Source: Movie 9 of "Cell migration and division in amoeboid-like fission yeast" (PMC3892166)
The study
The authors use Schizosaccharomyces pombe lacking pck2, a protein kinase C homologue needed for wall synthesis. The wall is removed with enzymes and cells recover in sorbitol medium, rebuilding only a weak or partial wall (RP-pck2Δ cells). They ask how this affects cell shape and division.

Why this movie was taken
To follow the cytokinetic ring and the cell surface in living RP-pck2Δ cells. Red is myosin light chain Rlc1 (Rlc1-tdTomato), marking the actomyosin ring. Green is CAAX-GFP (plasma membrane) and, according to the matching figure, Cut11-GFP (nuclear envelope). Frames are maximum projections of several focal planes; the caption states 10 min intervals over 140 min. Single panel, no printed clock or scale bar.

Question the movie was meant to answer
How do the actomyosin ring, the nuclei and the cell outline behave over time, and does the cell divide?

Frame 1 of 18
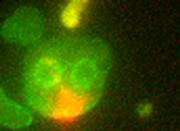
A fission yeast cell normally divides by assembling a ring of actin and myosin at its middle. The ring tightens while glucan synthases build a septum behind it, and the rigid wall supplies the rod shape that keeps the ring centred and anchored, as well as a firm base for the septum. This cell has had its wall stripped off and, without Pck2, which promotes wall synthesis, has probably rebuilt only a flimsy one. The movie therefore asks whether myosin can still organise and divide a cell with little mechanical support.

The cell is now broad and rounded rather than rod-shaped, as expected when turgor is no longer channelled by a stiff wall. It holds two round nuclei side by side, outlined by what is probably Cut11 in their envelopes, so it has most likely completed at least one nuclear division without separating into two cells. Rlc1 is concentrated in a wedge against the cortex on one side, its tip pointing between the nuclei. This may be an off-centre ring seen obliquely, or one that has slipped or collapsed; the projection cannot separate these. No membrane partition or clear furrow lies between the nuclei, so cytokinesis is not complete. Smaller Rlc1 spots near one nucleus are of uncertain identity.

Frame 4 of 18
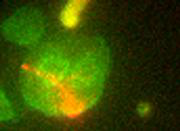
The cell is reorganising its myosin from a cortical mass into a long strand, probably the start or edge-on view of a new cytokinetic ring. At first only loose Rlc1 streaks and patches lay near the left nucleus, shifting position and reaching the left cortex. They then became a continuous line within a single frame interval, running from the wedge to a bright spot at that cortex. Such quick alignment fits actin filaments and myosin pulling scattered clusters together, as in normal ring assembly, although rotation of an existing ring into view could look similar. The earlier spots near the nucleus were therefore probably part of this cortical network, seen over the nucleus in projection.

The wedge narrows but persists, so the strand may draw myosin from it. The line seems to pass beside both nuclei rather than between them, suggesting that ring placement is poorly coupled to nuclear position. The nuclear outlines are now blurred, however, and no clear furrow has formed.

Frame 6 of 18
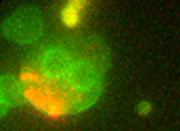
The myosin strand did not hold its position: it has been swept sideways to the cortex, away from the nuclei, and merged with the wedge into a broad band. The strand first thickened and moved toward the nearby cell edge, shrinking the cytoplasm on its far side, and then came to lie along that edge; the bright Rlc1 as a whole shifted by about a quarter of the cell's width. A separate short Rlc1 bar now remains at the left cortex, with faint streaks between it and the band.

This looks like a ring slipping over a rounded surface. In other work, rings in fission yeast spheroplasts also slide and eventually disassemble [PMC5863765], probably because a smaller circumference lies to one side and little wall or septum anchors them. The two nuclei are clear again and have also moved: the line joining them has turned by about 25 degrees, each nucleus shifting by roughly a tenth of the cell's width. The strand swept across without turning in the same way, so the cell did not simply rotate as a rigid body in the plane of view, but a roll out of that plane remains possible. Both nuclei lie on the same side of the band, with no furrow between them, so its contraction is not separating them.

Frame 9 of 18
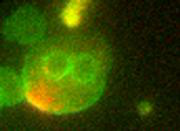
The cell is losing its contractile structure without having divided. The separate Rlc1 bar was gone within one frame, probably merged into the band, which became a smooth cap against the lower-left cortex. The cap then loosened: its inner edge blurred, a few spots were briefly left along the bottom cortex, and bright Rlc1 is now confined to a patch about half the area of the earlier cap, with scattered puncta.

In normal cells, myosin leaves the ring as constriction finishes. Here, dispersal probably means that actomyosin is disassembling without a septum to hold it. Diffuse Rlc1 signal rises in the rest of the cell over the same interval, by roughly 40 to 50 percent, which fits release from the cap into the cytoplasm and is not what bleaching would produce; a change of focus could still contribute. A ring that had slipped and fully closed should shrink to a compact spot, so this broad, fading cap suggests collapse more than completed constriction.

CAAX-GFP marks a smoothly rounded surface with no furrow. The two nuclei still share one cytoplasm and have drawn closer until they lie side by side; the bright line between them is probably their abutting or overlapping envelopes, not a partition.

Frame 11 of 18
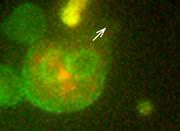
Myosin has left the side cortex and gathered again nearer the cell's centre, so the earlier fading was a rearrangement rather than the final collapse I suggested. Within one frame the Rlc1 cap gave way to a broken strand running from beside the nuclei toward the bottom of the cell. The strand then condensed into a compact cluster next to the nuclei, with a looser patch below it and diffuse signal over the left nucleus. The diffuse Rlc1 throughout the cell rose further as the cap vanished, so the old structure probably disassembled at least partly and myosin was recruited anew; some may also have slid over the upper or lower surface, which the projection places in the middle. Contraction without a stable anchor would give such clumping.

CAAX-GFP still shows no furrow, and both nuclei remain in one cell, the left one now indistinct. The authors' arrow, which marks the formation of a protrusion, points to a haze just beyond the cell edge on the side of the right nucleus. The haze is still barely above background, so this is at most the very start of an outgrowth. A local weakness in the wall yielding to internal pressure is a likely cause, but neither wall nor pressure is reported here.

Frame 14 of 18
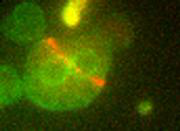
The cell has assembled a second, better-placed actomyosin ring. The Rlc1 cluster beside the nuclei first spread into a broken strand with bright patches near one cortex, then became a line spanning the cell. Its ends are now brightest, and its middle is thin and patchy, as expected for a ring seen nearly edge-on, with myosin stacked in projection where the ring turns at the cortex. Rotation may contribute to this view, but another RP-pck2Δ cell from the same study also collapses its ring into a clump and then strings a new one out from it. The line runs between the two nuclei, so my suggestion that ring placement is poorly coupled to the nuclei fits the first attempt better than this one. With still only two nuclei, the cell is probably retrying the same division. In other work, fission yeast with a disturbed ring stay in a cytokinesis-competent state that keeps repairing it and requires septation signalling [PMC7661037]; that may be happening here.

The line has not clearly shortened, and no deep furrow is visible, so constriction is unproven. The protrusion has become plain: over these three intervals the haze brightened and pushed outward into a rounded lobe that carries weak, diffuse Rlc1 and sits against the cell edge near the smaller compartment. Growth outward from the margin fits cytoplasm being pushed out through weak wall, probably by turgor.

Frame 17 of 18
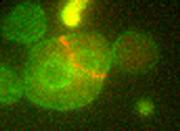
The second ring has held its place between the two nuclei for three intervals, longer than the first attempt lasted, and is now deforming slowly. The Rlc1 line stays continuous or nearly so, but both ends have crept toward the smaller compartment's side, one more than the other, and the middle bows. The line has become about 15 to 20 percent shorter. The cell's own width along that line has fallen by about 10 percent, so much of the shortening reflects sliding to a narrower place, with weak contraction possible. A ring tilting in projection could look the same. CAAX-GFP suggests only shallow notches where the line meets the surface, with no membrane partition, so division remains incomplete.

The protrusion has rounded into a distinct ball with its own membrane outline, diffuse Rlc1 signal and no recognisable nuclear outline. Because it grew out from this cell's margin step by step, it is most likely extruded cytoplasm rather than a neighbour drifting into focus. Between two frames it swung around the cell surface while the nuclei barely turned, as a ball on a narrow neck might, although no neck is resolved and it may already be detached. The ring lies between the nuclei and not at the ball's base, so nothing visible suggests that it pinched the ball off.

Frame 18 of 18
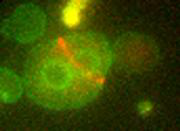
The second ring has straightened and stayed between the two nuclei instead of continuing toward the smaller compartment. The bowed, patchy Rlc1 line is now straighter and more even, and its ends have moved back slightly toward the larger compartment's side and become compact and bright at the cortex. This weakens my earlier suggestion of steady sliding: the ring is probably flexing or changing tilt around a roughly stable position. Tension could straighten it, but its span has not decreased in this interval, so there is no added evidence for constriction.

CAAX-GFP still marks only shallow indentations near the ring's ends, most clearly on the side where the ring meets the cell edge below the protrusion, with no partition between the clearly outlined nuclei. Within this movie, then, the cell loses one misplaced ring, builds a better-placed one and remains binucleate. Ring assembly evidently survives the wall defect, while anchoring and ingression are probably what fail or lag.

The protrusion still rests against the cell, keeps its diffuse Rlc1 and has received no nucleus; its membrane outline is less crisp, probably a focus change. In another RP-pck2Δ cell of this study, a protrusion that also began without a nucleus was entered by one squeezing through a constriction, so division through the protrusion remains possible after this movie ends.

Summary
Fission yeast divides by tightening an actomyosin ring while a septum grows behind it, and the wall helps to hold the ring in place. This wall-deficient pck2Δ cell builds rings and pushes out a protrusion but does not visibly divide. Times assume the captioned 10 min per frame; the 18 frames then span 170 min, not the stated 140, so they are approximate.

At 0 min (frame 1) the rounded cell already has two nuclei and a wedge of Rlc1 against one cortex. By 30 min (frame 4) the myosin forms a strand beside the nuclei, and by 50 min (frame 6) it lies as a broad band at the cell edge, probably because an unanchored ring slipped. The band becomes a cap and loosens by 80 min (frame 9), while diffuse Rlc1 rises in the cytoplasm. Myosin then gathers beside the nuclei at 100 min (frame 11) and spans the cell between them from about 120 min (frame 13). This second ring shortens by roughly 15 percent by 170 min (frame 18), mostly as it shifts to a narrower part of the cell. From about frame 11 a protrusion grows from the cell margin and rounds into a ball without a nucleus.

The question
The movie answers this partly. The actomyosin is unstable at first: it moves to one side and loosens (frames 4–9), clusters (frame 11), then forms a more stable ring between the nuclei (frames 13–18). The nuclei stay two in number and share one cell; they draw together by frames 9–10, and the line joining them turns by about 45 degrees between frames 7 and 18. The cell body stays rounded, with a protrusion on one side and only shallow notches near the second ring's ends (frames 17–18). The cell does not divide within the movie, since no membrane partition appears and no nucleus enters the protrusion. Projection and possible cell rotation leave sliding and constriction unproven. Later division remains possible, and without a septum marker or a wild-type control the cause of failure is not shown.

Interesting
1. The cell apparently makes a second, better-placed ring without gaining nuclei. Diffuse Rlc1 rises as the first structure disappears, and a sister movie shows another cell rebuilding a ring from a collapsed clump, so reassembly is likely but not proven. Septation signalling may keep a repair state active, as it does in other fission yeast with disturbed rings [PMC7661037]. Imaging Sid2 or Cdc7 with Rlc1 in full z-stacks, and photoconverting the first ring's myosin, would test this.

2. The nuclear pair keeps turning, and the second ring ends up between the nuclei where the first was not. The nuclei may move into place relative to the ring, the ring may form where the nuclei dictate, or the whole cell may roll. Confidence is low because depth is lost in projection. Three-dimensional tracking of nuclei, spindle microtubules and a fixed mark on the surface would separate these.

3. The protrusion carries diffuse Rlc1 but no nucleus, and the ring is not at its base. In a sister movie a nucleus squeezes into such a protrusion, so outgrowth rather than ring closure may be what separates daughters in these cells. It is fairly certain that the ball came from this cell; whether it remains connected is not. Photobleaching a cytoplasmic marker in the ball would test continuity, and longer imaging would show whether a nucleus enters.

